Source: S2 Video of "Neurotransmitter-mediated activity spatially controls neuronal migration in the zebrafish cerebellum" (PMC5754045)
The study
The authors film tegmental hindbrain nuclei neurons (THNs) in living, sedated zebrafish embryos. These neurons arise at the upper rhombic lip of the developing cerebellum between 24 and 48 hours post fertilization and migrate to the tegmental hindbrain. The authors use calcium sensors, light-gated channels and drugs to ask what regulates this migration.

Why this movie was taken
It is part of the basic description of untreated neurons. Two embryos are shown side by side, each as a transmitted-light panel (grey, outlining the cerebellum) to the left of a fluorescence panel (yellow). Yellow is YFP targeted to the plasma membrane, transiently expressed in THNs, so it outlines cell bodies and processes. Embryos were mounted on their side for confocal imaging. Coloured arrows and arrowheads point to individual cells; anatomical structures are not labelled in the frames. The clock (h:min) runs from 00:00 to 04:00 over 25 frames, so about 10 min apart. Scale bar 20 µm. The exact age at the start is not stated for this movie.

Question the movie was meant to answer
What shapes do these neurons have as they migrate, and do these differ with time or position in the tissue?

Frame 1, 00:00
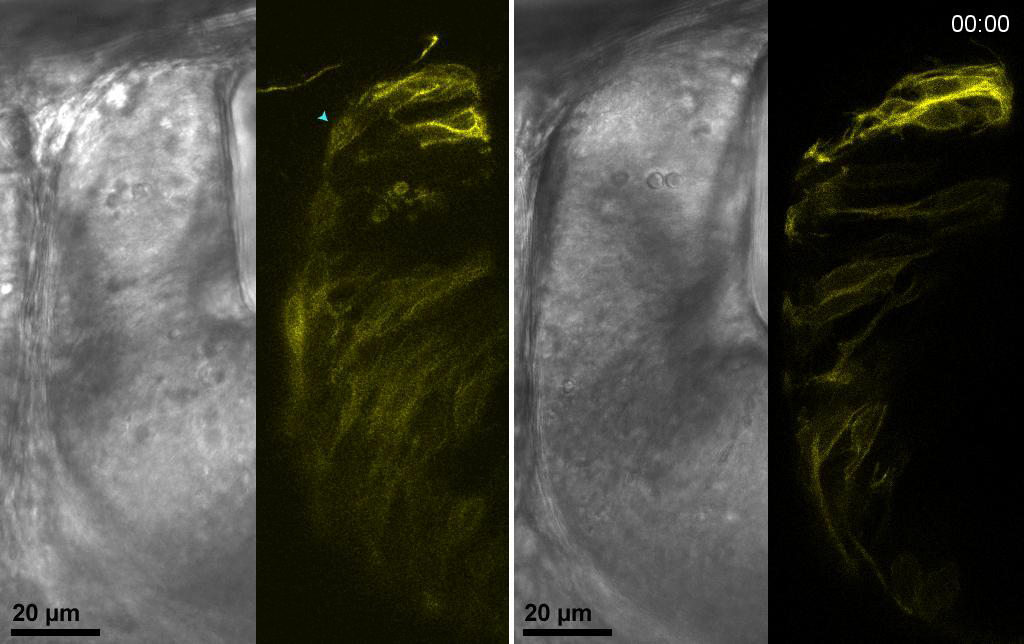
Tegmental hindbrain nuclei neurons are leaving their birthplace in the upper rhombic lip, the dorsal germinal edge of the cerebellum. From other work, they travel anteriorly over the dorsal cerebellum, then turn ventrally near the midbrain-hindbrain boundary toward the tegmentum. Migrating neurons typically extend a leading process that explores and adheres, while actomyosin and microtubules bring the nucleus and soma forward. Membrane YFP reports the outline of this machinery, not its activity, so the movie asks whether cell shape changes along the route or with time.

Both embryos already have neurons at several stages. The most strongly labelled cells crowd the dorsal edge, beside a clear space that is probably the fourth ventricle, so this is probably the rhombic lip. They are elongated along the dorsal surface, and in the second embryo their processes reach toward the bend. In the first embryo, the marked neuron sits at that bend with a compact, tapered soma, possibly beginning its turn. Below it, spindle-shaped profiles lie along the boundary; in the second embryo, thin processes follow the margin ventrally. Fainter elongated cells cross the tissue interior, and could be weakly expressing neurons or neuroepithelial cells. One frame cannot show direction or speed, so the route remains an inference from position and shape.

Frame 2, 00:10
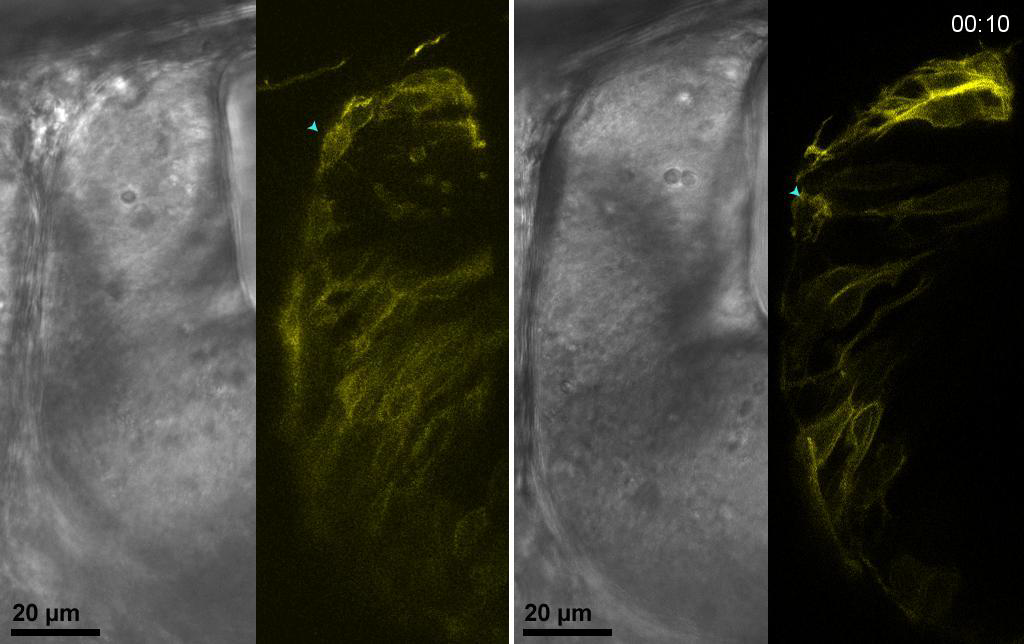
The marked neuron in the first embryo is now probably rounding the bend from the dorsal surface into the ventral path. Its soma lies about 3 µm farther along the margin, while the spindle-shaped profile below has barely moved, so drift of the whole embryo is an unlikely explanation. The narrow end points ventrally, as expected if a short leading process is anchoring ahead and actomyosin is drawing the soma after it. A second profile follows close behind. Interior detail has also changed in the transmitted light, so a focal shift may account for some of the sharper outlines, and one 10-minute step cannot establish a speed.

In the second embryo, a newly marked neuron at the bend has a compact, irregular soma. Just dorsal to it, fine projections at the front of the stream have changed shape with little net advance, suggesting local probing before the turn. The ventral profiles remain slender along the margin. This supports a shape difference by position, although no single cell has yet been followed through the change.

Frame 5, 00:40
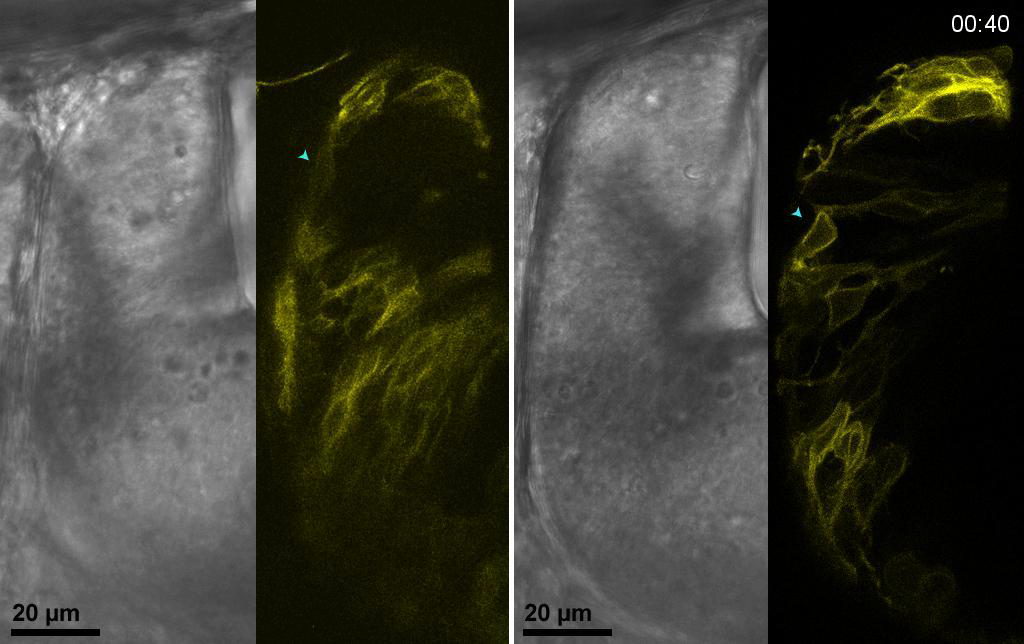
The marked neurons are now committed to the ventral path, and both lengthen as they leave the bend. In the first embryo the neuron advances about 6-7 µm in 30 minutes and stretches from a compact soma into a narrow profile along the margin. It also dims, probably because it is slipping partly out of the focal plane, so its exact ends are uncertain.

The second embryo's neuron moves unevenly. Its rear shifts about 4 µm in the first 10 minutes, then almost stops while the soma changes from irregular to a smooth oval and then a teardrop, its narrow ventral end meeting the margin. Probing projections have probably given way to one dominant leading process that anchors before the nucleus is next pulled forward, although force and adhesion are not reported here.

Just behind it, cells at the dorsal front keep remodelling fine, branched projections with little net advance. A single cell has now been followed through a shape change, so form varies with time as well as position.

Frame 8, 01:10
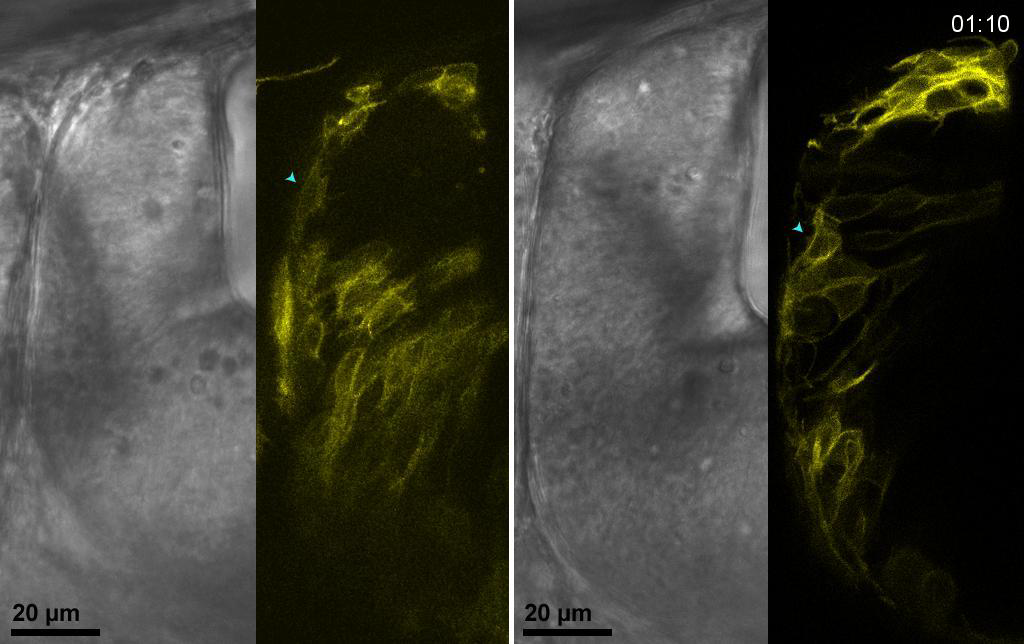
The marked neurons keep heading ventrally, but at different rates. In the first embryo the neuron glides about 6 µm in 30 minutes, roughly 2 µm per 10 minutes with a slightly shorter last step. It is now a clear spindle, with a thin trailing process toward the bend and a leading end along the margin. Its sharper outline supports the earlier reading that the dimming was loss of focus. A bipolar form fits a soma drawn along an aligned leading process, probably by actomyosin and microtubule-based pulling.

The second embryo's neuron shows little of the soma advance I anticipated. Its rear moves about 3-4 µm unevenly and tapers to a thin dorsal tip, while the soma stays pressed against ventral neighbours. Rear retraction may be preceding the next nuclear move, or neighbours may be slowing it.

Behind it, a cell at the dorsal front extends a long process toward the bend by 00:50, which then becomes beaded and fragmentary, suggesting reversible probing or partial loss from focus.

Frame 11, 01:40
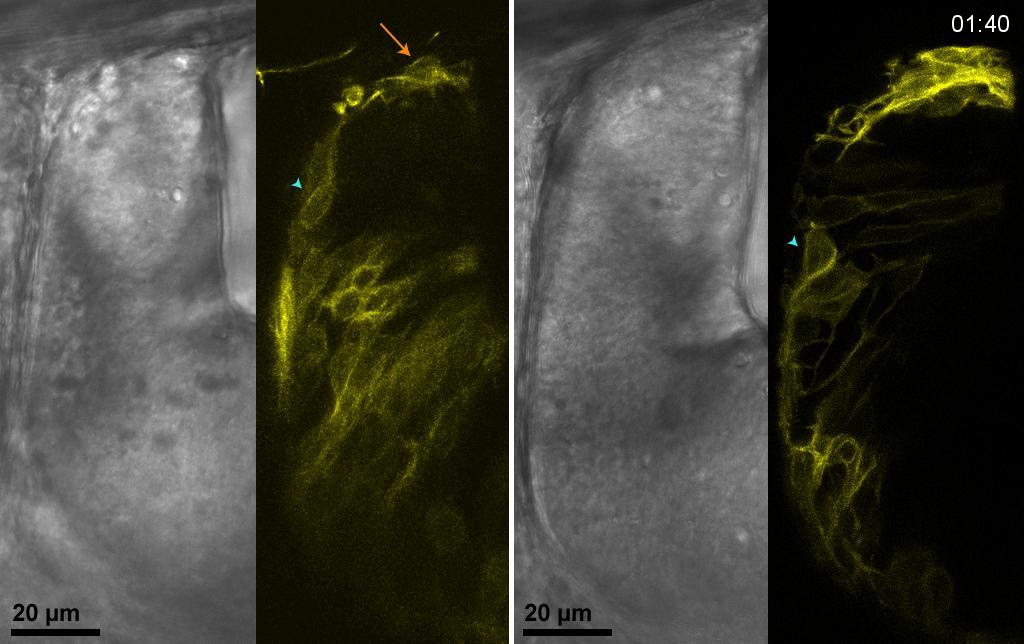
The ventral neurons slow down while cells behind them keep arriving, so migration looks stop-and-go and the stream is closing up. In the first embryo the marked neuron creeps only about 2 µm, mostly in the first 10 minutes. It briefly broadens and puts out a point toward the tissue interior, then settles as a smooth oval. A follower passes the bend as a stretched profile and ends with its soma directly behind; the strand I called a trailing process may therefore have been this follower's leading process. At the bend behind it, strongly labelled membrane condenses by 01:30 and is a ring-shaped sphere with a smaller fragment beside it by 01:40, perhaps a dying cell or a shed piece of one.

Still on the dorsal surface, a newly marked neuron flattens from a compact soma, moves several micrometres toward the bend and bears fine processes at more than one point. This probing form fits a cell still choosing among directions.

The second embryo's neuron advances about 3-4 µm in two small steps around a stall, becoming a fuller teardrop as its ventral end narrows along the margin. Probably leading-process adhesion and soma pulling alternate, though crowding could also set the pauses.

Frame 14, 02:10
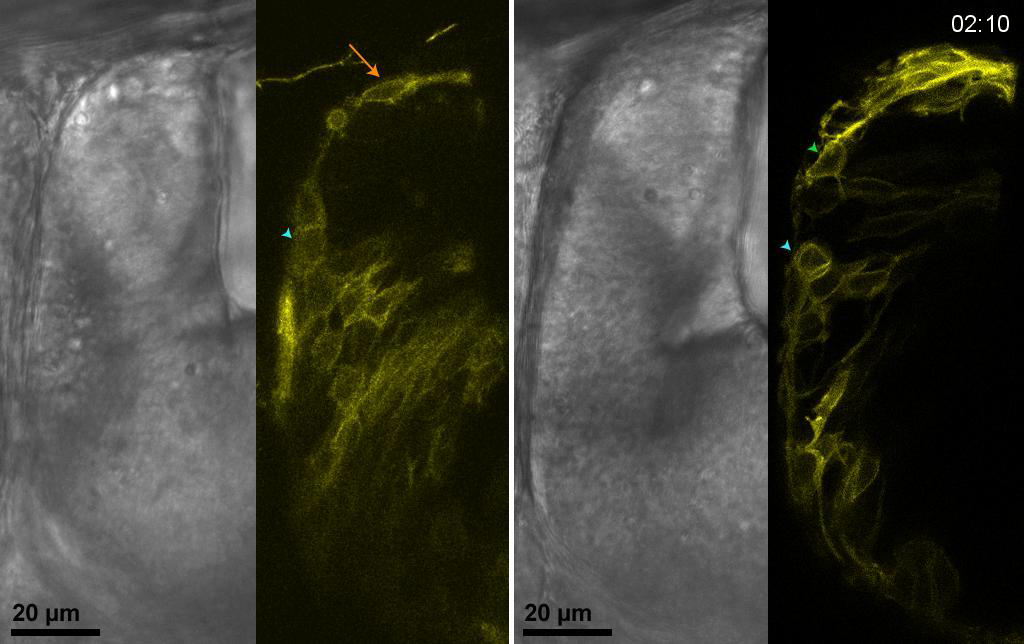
The first embryo's marked ventral neuron has resumed its run: it creeps only about 1 µm in the first 10 minutes, then covers roughly 10 µm in the next 20, closing on the ventral cluster with its follower still behind. A crowded path therefore did not stop it, so the earlier pause more likely belongs to the neuron's own move-and-rest cycle, or neighbours ahead shifted.

Its dorsal companion advances about 8-9 µm at a steadier pace, becoming a smooth spindle with a long trailing process toward the rhombic lip, so dorsal cells can be clearly polarised. The labelled sphere, about 4-5 µm across, still lies at the bend ahead of it.

In the second embryo, a newly marked neuron brings its soma into the bend, where branched projections had been probing. Probably a leading process was stabilised and the nucleus drawn after it, though overlapping neighbours obscure which cell owned those projections. The older ventral neuron barely advances; its teardrop soma rounds up, consistent with a resting phase with less pulling on it. Farther ventrally, an unmarked neuron brightens, probably by coming into focus. It has one long axis toward the margin but bears short side spikes, so fine protrusions are not confined to the dorsal front and bend.

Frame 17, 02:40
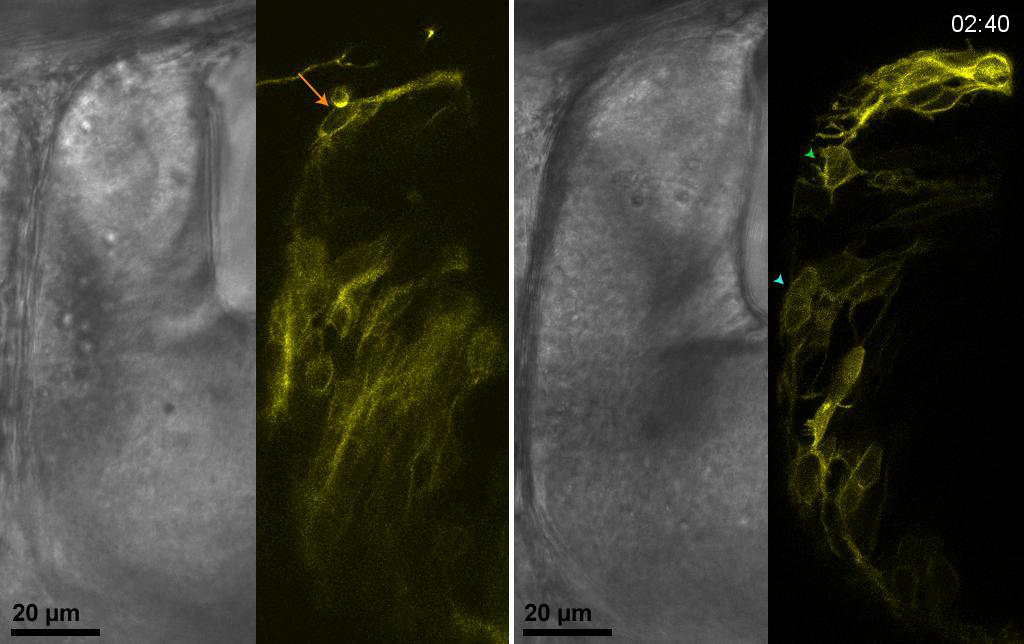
The bend now looks like a decision point, where neurons stop and probe before turning. In the first embryo the dorsal neuron glides about 13 µm in 20 minutes, then advances only 1-2 µm. Its tapered soma reaches the bend, with its trailing process still stretched toward the rhombic lip.

The second embryo's neuron at the bend makes almost no net progress. It frays into several fine ventral projections by 02:20, then its soma turns angular, with processes toward both the margin and the interior. This weakens my earlier idea that one leading process had been stabilised. Several actin-driven protrusions are probably sampling guidance or adhesion cues instead, with no dominant one to pull the nucleus. Just interior to it, a faint cell spanning inward toward the ventricle is intact at 02:30 but broken into a row of small vesicle-like profiles by 02:40. So abrupt a fragmentation suggests cell death, possibly of a neuroepithelial cell, although a focal shift is not excluded.

Farther ventrally, the rounded neuron resumes in steady steps, covering about 8 µm and elongating along the margin, so rounding was a reversible rest. The first embryo's ventral neuron advances another 6-7 µm by 02:30, then can no longer be told apart from the cluster, so whether it stops there is unknown.

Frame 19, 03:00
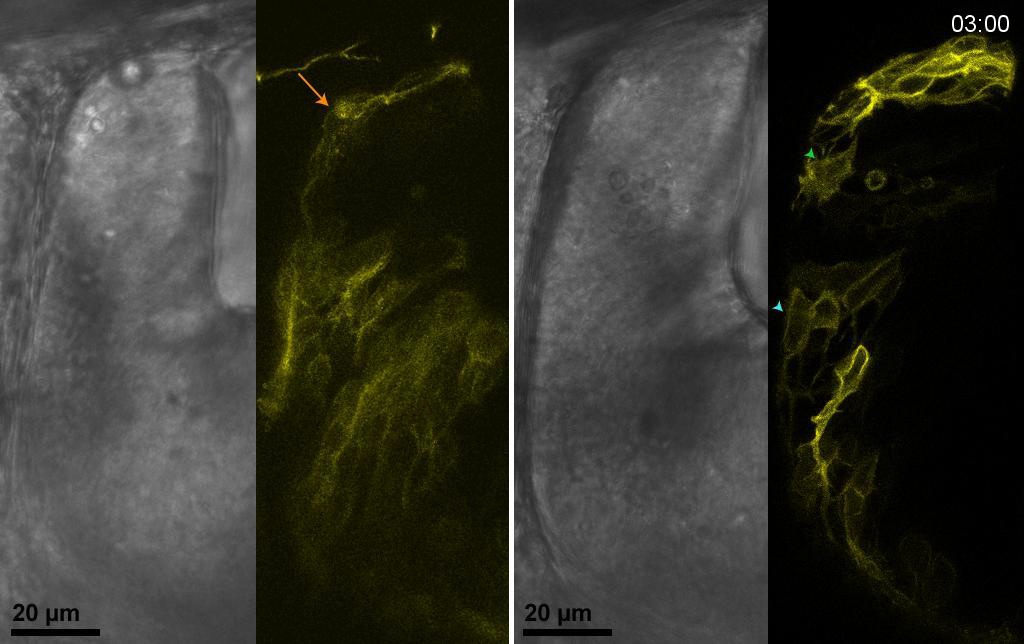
The two marked neurons at the bend are still held there, while membrane ahead of and around them keeps changing. In the first embryo the dorsal neuron's soma stays at the bend for all 20 minutes, while a line curving about 25 µm ventrally along the margin, only faint before, becomes clear and reaches toward the ventral cluster. It could be this neuron's leading process, with adhesion ahead of the next nuclear pull. Equally, it could be the outer edge of a dim neuron lying ahead, because a fainter soma-like outline lies just inside it. A trailing process still points back toward the rhombic lip.

In the second embryo the bend neuron rounds up by 02:50, then spreads again with several short ventral projections as its soma creeps about 3 µm, and a thin process links its dorsal end to the front behind. Repeated retraction and re-extension fits continued sampling, now biased ventrally. Followers fill the dorsal front just behind it. Past the bend, the older neuron keeps gliding about 6 µm as a spindle, so stalling is local, not embryo-wide.

Interior to the bend, the fragmented cell resolves into separate membrane-bound spheres, the largest about 5 µm across, which fits apoptotic bodies; no death marker is present.

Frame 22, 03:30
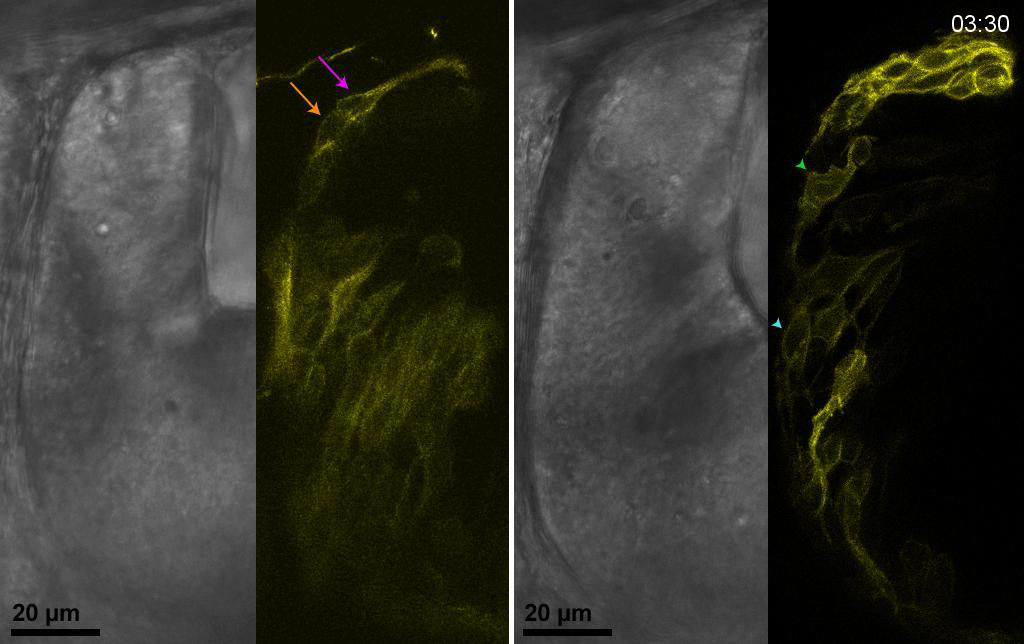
The neurons stalled at the bend now break out of it. In the second embryo the bend neuron still bristles with short ventral projections at 03:10, then by 03:30 becomes a tapered profile with a process along the margin toward the cells ahead and another reaching dorsally behind. Its soma advances about 3-4 µm, mostly in the last step, so a stabilised leading process probably now gives actomyosin a single direction of pull. The older neuron gains about 4 µm but is slowing.

In the first embryo the marked neuron begins to slide past the bend after 03:10. The dim membrane ventral to it resolves by 03:30 into the soma of another, unmarked neuron directly ahead, so much of the strand seen there before may have belonged to that cell, coming into focus. A follower is now marked directly behind, so the "trailing process" I described was probably at least partly this cell. The neurons are turning in single file, in contact with one another.

The largest interior sphere travels about 7 µm and ends against the second embryo's bend neuron, whose rear process appears to curve around it; whether it is pushed, carried or engulfed cannot be told. In the rhombic lip a cell rounds up by 03:20, possibly for mitosis, but no division is resolved.

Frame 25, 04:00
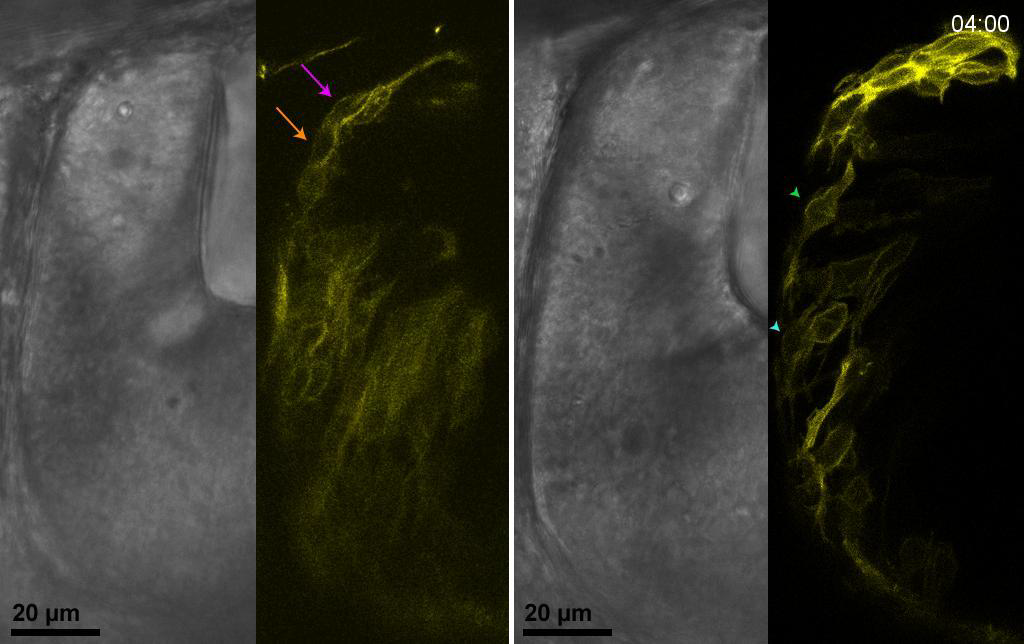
The bend neuron in the second embryo completes its turn, leaving the dorsal front as a polarised bipolar cell. Its soma advances about 5 µm by 03:50, shedding its ragged edge, then holds still while the leading process lengthens ventrally along the margin. The pull on the nucleus and growth of the process therefore probably alternate. Its thin dorsal process still trails behind, apparently touching a follower at 03:50 and separated from it by a small gap at 04:00. The labelled sphere stays at the bend, so it was not part of this soma. Followers entering the bend display the same fine ventral projections, which supports probing as a common behaviour there.

In the first embryo three somata now file past the bend: an unmarked one leads, and the two marked neurons behind it advance about 6-7 µm and 4-5 µm, in steps broken by a shared pause near 03:50. Such contact makes a common brake or adhesion between neighbours plausible, but neither is reported here. The rear marked neuron keeps a long process toward the rhombic lip.

The older ventral neuron moves only about 1 µm, resting again. The rounded rhombic lip cell is no longer recognisable by 03:50, without resolved daughters, so mitosis remains unproven. Overall, shape changes with the move-and-rest cycle and, in these few cells, probably with position.

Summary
Tegmental hindbrain neurons leave the upper rhombic lip, move along the dorsal cerebellar surface, turn at a bend and continue ventrally along the margin, probably the midbrain-hindbrain boundary, as a loose stream. Each neuron moves in steps. Processes sample the path, one probably stabilises, and actomyosin and microtubules then probably bring the soma forward; membrane YFP shows only the shapes. Zebrafish cerebellar granule neurons likewise alternate rests with elongation and forward movement (PMC2766073).

In the first embryo, the neuron marked from 00:00 passed the bend and advanced about 28 µm by 02:10, with a slow interval around 01:20-01:50. A later dorsal neuron glided to the bend as a spindle by 02:30, halted until about 03:10, then advanced ventrally between an unmarked neuron ahead and a follower behind.

In the second embryo, the neuron marked by 00:40 advanced about 26 µm by 04:00, rounding near 02:10 before resuming. Another neuron stalled at the bend from 02:10, frayed into several projections at 02:20, rounded at 02:50, spread again by 03:00, then moved about 9 µm and became bipolar by 04:00. Migration was still under way at the end.

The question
The movie answers partly. The neurons are not fixed in one form: they can be spindles, teardrops, rounded cells or irregular cells with several processes. Time clearly matters, because single neurons change shape: the second embryo's older neuron is a teardrop at 00:40, round at 02:10 and elongated by 03:00. Position may matter. Neurons on the dorsal surface are often elongated with a long process (first embryo, 02:10), those at the bend can be compact or multi-process (second embryo, 03:00), and those past it often have one axis along the margin (second embryo, 04:00). There are exceptions: a ventral neuron rounds up, another ventral neuron bears side spikes (second embryo, 02:10), and the first embryo's later neuron keeps a tapered, elongated form at the bend (02:40). No shape is therefore tied to one place. The main limits are few trackable cells, overlap, focus changes and unknown starting age. No neuron was followed along the whole route.

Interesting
1. The bend may be a checkpoint where neurons reselect direction. The second embryo's neuron had several ventral projections during its stall (03:00) and one axis after leaving (04:00). I am fairly confident of the sequence in this cell, less of its generality. Single-cell labelling with actin and centrosome reporters, then perturbing local guidance or adhesion cues, would test it.

2. Ventral neurons may be growing axons while others still migrate. In the second embryo, a thin process already runs far along the ventral margin at 00:00; by 03:00 and 04:00 a thicker labelled bundle occupies about the same path without clearly reaching farther. This could be later axons joining a pioneer, and these neurons are reported to form axons toward the end of migration (PMC6132429). Confidence is low, since focus could reveal existing fibres. Full-depth imaging with an axonal marker and photoconversion of single somas would decide.

3. Some labelled cells near the path may be dying. In the second embryo, a cell interior to the bend is intact at 02:30, broken up at 02:40 and replaced by membrane-bound spheres by 03:00; one sphere then moves to the bend neuron's rear process by 03:30. In the first embryo, spheres lie in the interior at 00:00 and at the bend from 01:40 to 02:20. Confidence is moderate that cells or processes fragment, low for the cause; phototoxicity or focus could contribute. A live caspase or annexin reporter, with lower-light controls, would test for death, and a phagocyte marker would show whether neighbours take up the remains.

